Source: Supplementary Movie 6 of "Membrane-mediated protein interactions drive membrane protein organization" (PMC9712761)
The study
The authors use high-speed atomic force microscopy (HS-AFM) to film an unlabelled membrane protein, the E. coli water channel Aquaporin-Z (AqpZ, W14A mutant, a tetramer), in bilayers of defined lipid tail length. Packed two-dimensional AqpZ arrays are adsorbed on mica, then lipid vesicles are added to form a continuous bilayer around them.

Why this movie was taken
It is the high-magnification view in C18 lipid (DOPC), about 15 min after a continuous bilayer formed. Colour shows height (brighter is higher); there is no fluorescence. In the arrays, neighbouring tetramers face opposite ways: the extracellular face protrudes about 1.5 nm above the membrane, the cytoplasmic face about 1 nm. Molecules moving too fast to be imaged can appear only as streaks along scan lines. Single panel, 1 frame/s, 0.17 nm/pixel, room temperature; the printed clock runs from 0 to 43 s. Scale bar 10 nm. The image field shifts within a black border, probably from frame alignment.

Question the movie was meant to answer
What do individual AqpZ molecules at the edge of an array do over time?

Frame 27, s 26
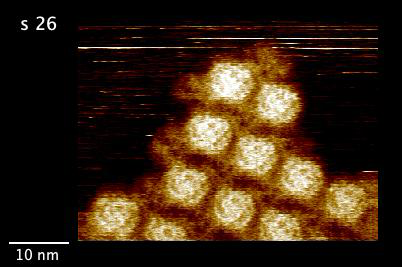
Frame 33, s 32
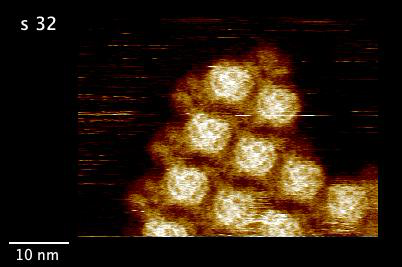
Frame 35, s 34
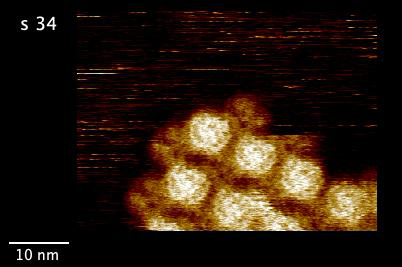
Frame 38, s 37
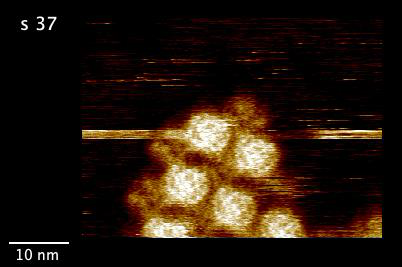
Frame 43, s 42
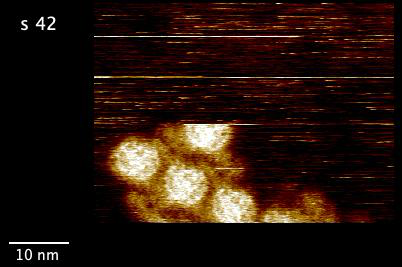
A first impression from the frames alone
A short-lived streaky, very high patch appears inside the lattice just before the burst of losses. Seen: at 32 s streaky height fills a gap that had been clear. By 35 s the patch looks as bright as the tall tetramers or brighter. It merges two of them through 36 s, and at 37 s they are separate again. At 33 s streaky height also extends beside a tall tetramer one row up. Other tetramers in these frames stay fairly sharp, so a tip blunted throughout does not explain it easily. The patch begins about one second before the terminal row is lost and ends as the right flank finishes shedding. Inference: it could be an extra protein or lipid cluster on top of the array, a tetramer pushed up or rattling under lattice strain, or a local tip interaction. If it reports strain, a disturbance within the lattice may precede the edge collapse.

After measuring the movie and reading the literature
Streaky bright patch, cause unproven, on protein array
A bright, flickering spot sat for about five seconds in a gap of a water-channel protein array; in a sister movie 33 of 47 similar spots were not followed by nearby loss, and although loss was commoner than expected around them it was raised before them as well as after, so the spot is more likely loose surface material or a tip effect than a proven cause of collapse.

What would settle this cannot be run: no raw height, retrace or phase is supplied, and my test of lattice-lock against scan-lock failed. One result also went against my first reading, that patches have no link to loss.

Seen: in a gap between two tall AqpZ tetramers, brightness rises from about 0.34 to 0.51 at 32 s, peaks at 0.84 at 35 s with half its pixels near the top of the display, and is 0.31 at 37 s. It flickers from line to line except at its peak. A fainter patch lies at a similar site one row up at 33 s. The fully visible tall tetramers keep their places, and the flanking tall pair is not lost. The low tetramer above the patch cannot be judged.

Bright patches appear in all three sister movies opened, though Movie 4 shows a lasting star rather than a brief streak and Movie 7 contributes one event, at a corner at 109.0 s, nearer the centre at 109.5 s and absent at 110 s, with no shrinkage.

Only Movie 5 was counted. Of 47 patch onsets, 33 had no local loss within 5 s. The other 14 exceed the 5.4 expected at places equally far from an edge and the 8.4 expected at the same place at other times (p below 0.001 and 0.019). Yet loss before the patch is raised too: 10 of 47 against 4.7 and 5.5. Gains are not. The excess falls away from the edge (4 of 25 against 2.0 at more than 6 nm, p 0.11). Onsets come from one movie of two panels, mostly the right one, and the 20 nm2 limit was my choice. Patches therefore mark shrinking regions in that movie; they are not shown to precede or cause the shrinkage.

In the main movie, 6 of 7 other tall-site losses had no detected patch in the preceding two frames; one followed a bright blob at frame 25. One burst at 32-37 s cannot carry a causal claim.

Inferred: loose material on the array or shuttled by the tip (~60%), perhaps shed protein. A pure tip or feedback fault (~15%) and local loosening or a rattling tetramer (~15%) remain open. The paper's Fig. 2d prints the 35 s frame and marks only edge losses; its text treats streaks in open membrane only. The nearest other paper opened, on FocA and GlpF clusters, reports edge molecules that tilt, not gap patches. What is left as new is one unexplained association in one movie.

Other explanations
(1) Local tip or feedback fault with no material: ~0.15. For: scan-line texture, low field limit, clipping. Against: confined to ~4-5 nm for five frames with other tetramers sharp. Needs retrace; cannot be run. (2) Local lattice loosening, or a tetramer lifted or rattling at a shrinking edge: ~0.15. For: loss enriched before and after patches; the nearest right-flank tetramer goes after frame 35. Against: flanking tall pair stays, patch lies in the gap. The low tetramer at (268,193) overlaps the streaks and cannot be judged. (3) Protein or oligomer inserted in the gap: ~0.05. For: two patches at similar sites. Against: height at or above the tall face; authors found no non-tetramers at edges in C14, C16, C18, which does not cover interiors. (4) Unlisted: ~0.05. Separately, patch as a CAUSE of the collapse, whatever the object: ~0.1; in the main movie 6 of 7 other tall-site losses had no detected patch in the preceding two frames, while one (26-27) followed a bright streaky blob at frame 25 about 7 nm away.

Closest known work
Nearest opened other paper: PMC12412613 (passages read): HS-AFM of FocA and GlpF clusters; molecules at cluster edges tilt more than central ones, so edge disorder of membrane protein clusters is known. Different proteins, no streaky gap patches in the passages read. PMC9712761 (source, opened): edge exchange and streaks of diffusing AqpZ; not patches on arrays. PMC9778525 (opened, keyword search gave no match; abstract seen): annexin V lattice with regular extra trimers in gaps. PMC7496922 (abstract seen, not opened): HS-AFM tip can disrupt weak binding. PMC6255864 (abstract seen, not opened): height spectroscopy. Left as new: only the unexplained association of patches with shrinking edges, in one movie.

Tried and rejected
Detector with 4 nm margin missed the known patch, discarded; revised version found frames 34-37 but missed frame 33 and the second-row patch. Whole-array area test gave no significant link (p 0.08-0.58) but is too blunt and is superseded. First local test, 20 of 63 against 10.2 expected, p 0.0005, was biased because its median used later frames and its controls were not matched for edge distance; repeated with past frames only and matched controls, where the link persisted. My earlier use of Movie 5 frames 94-99 as a case with neighbours intact is withdrawn: 86 nm2 was lost locally. Site-brightness rank (71% below the local median) is biased by detection and unused. Detector on Movies 4 and 7 fired on moving arrays.

